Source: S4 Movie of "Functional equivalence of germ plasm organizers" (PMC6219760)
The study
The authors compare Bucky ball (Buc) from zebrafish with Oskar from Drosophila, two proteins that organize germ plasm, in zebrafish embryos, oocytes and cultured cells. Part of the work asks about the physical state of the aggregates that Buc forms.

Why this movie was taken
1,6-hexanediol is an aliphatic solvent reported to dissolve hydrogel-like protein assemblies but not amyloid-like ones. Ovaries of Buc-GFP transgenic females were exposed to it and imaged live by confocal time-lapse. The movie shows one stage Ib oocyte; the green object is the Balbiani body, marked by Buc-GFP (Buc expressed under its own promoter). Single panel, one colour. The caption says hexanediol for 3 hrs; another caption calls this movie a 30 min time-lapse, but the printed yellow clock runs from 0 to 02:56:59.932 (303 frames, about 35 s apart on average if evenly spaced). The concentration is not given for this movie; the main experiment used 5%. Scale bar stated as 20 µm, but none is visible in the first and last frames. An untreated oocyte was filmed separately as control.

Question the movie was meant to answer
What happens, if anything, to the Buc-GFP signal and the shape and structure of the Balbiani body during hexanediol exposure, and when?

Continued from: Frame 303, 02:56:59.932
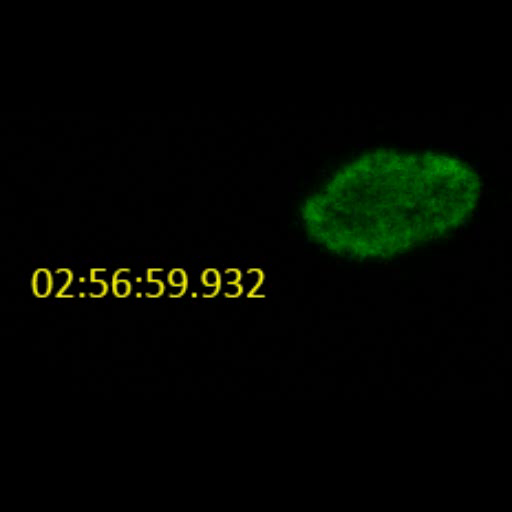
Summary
The oocyte gathers Buc-GFP into a Balbiani body, a membrane-free aggregate that, from other work, collects mitochondria and germ plasm RNAs and carries them to the vegetal cortex; Buc and its Xenopus relative are thought to build it from amyloid-like fibres (PMC5605089). Hexanediol weakens mainly hydrophobic contacts, so it tests what holds Buc together.

In the first five minutes the section through the body lost about two thirds of its Buc-GFP signal, shrank from about 35 by 16 µm to 28 by 12 µm and blurred at its rim, exposing a patchy interior. Nothing is shown between 04:59 and 31:29. From 31 to about 100 minutes the section grew again in steps, to about 36 by 20 µm, its edge sharpened, and its total signal recovered to a little under half the starting value. As it widened, a Buc-rich rim came to surround a Buc-poorer core crossed by fine strands. A dense shoulder patch on the rim appeared by 72 minutes, faded and returned once between 72 and 82 minutes, and then kept its place to the end. After about 100 minutes size and signal stayed nearly constant, and the core mesh held almost unchanged over stretches of about 19 minutes. A low bulge on one flank rose by 01:41, partly fell back before two hours and rose again from 02:11, beside a short nose. At 02:56:59 the body was still a single, irregular mass, with no detectable Buc gained in the cytoplasm.

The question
The Balbiani body dims early but does not dissolve, fragment or round up into a droplet during nearly three hours of stated hexanediol exposure. The frame at 00.00000 against 04:59.934 shows the signal loss and contraction; 31:29.931 against 01:12:29.935 shows the section regaining its size. Those at 01:26:29.934, 01:59:59.936 and 02:56:59.932 show the lasting single mass, with modest changes in outline.

The movie answers clearly that the body persists, but only partly what hexanediol does to it. The contraction was probably largely focal, because it reversed and the edge sharpened. Local brightness did not recover, so some early Buc loss is possible. Bleaching at a constant rate fits poorly, since hundreds of later scans hardly dimmed the rim, but settings could have changed in the unrecorded gap. The untreated oocyte (S1 and S3) also keeps one mass, for about 80 minutes, and its visible outline does not shrink in the first five minutes. Most of it is saturated, however, so it cannot rule out bleaching. Persistence fits a solid-like, possibly amyloid-like network, but solvent entry is not shown here.

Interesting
1. Buc-GFP dims fast, then the section regains size and part of its total signal, but not its local brightness. The optical plane probably slid off the body's widest part and returned, and a loose Buc fraction may also have been lost early. I am fairly confident of the focal part and not of the release. Film treated and untreated oocytes as unsaturated z-stacks at identical exposure from before solvent addition, and use FRAP to measure the mobile fraction before and after treatment.

2. The Buc-rich rim encloses a meshed, Buc-poorer core. It emerges as the section widens and fades reversibly with it, so it probably reflects the body's architecture, with organelles crowding the core, rather than Buc dissolved from inside. Confidence is moderate. Label mitochondria and ER in three dimensions, with and without hexanediol.

3. The fine mesh of the core keeps its pattern for about 19 minutes at a time (01:40 to 01:59, 02:20 to 02:39), almost as faithfully as between consecutive frames. The interior is therefore not visibly mixing during exposure, as a solid-like network would behave. I am confident of the pattern and moderately so of the reading, because trapped organelles or very high viscosity could also hold it. Track the mesh in an untreated, unsaturated body and test it with FRAP or photoconversion of a small Buc spot.

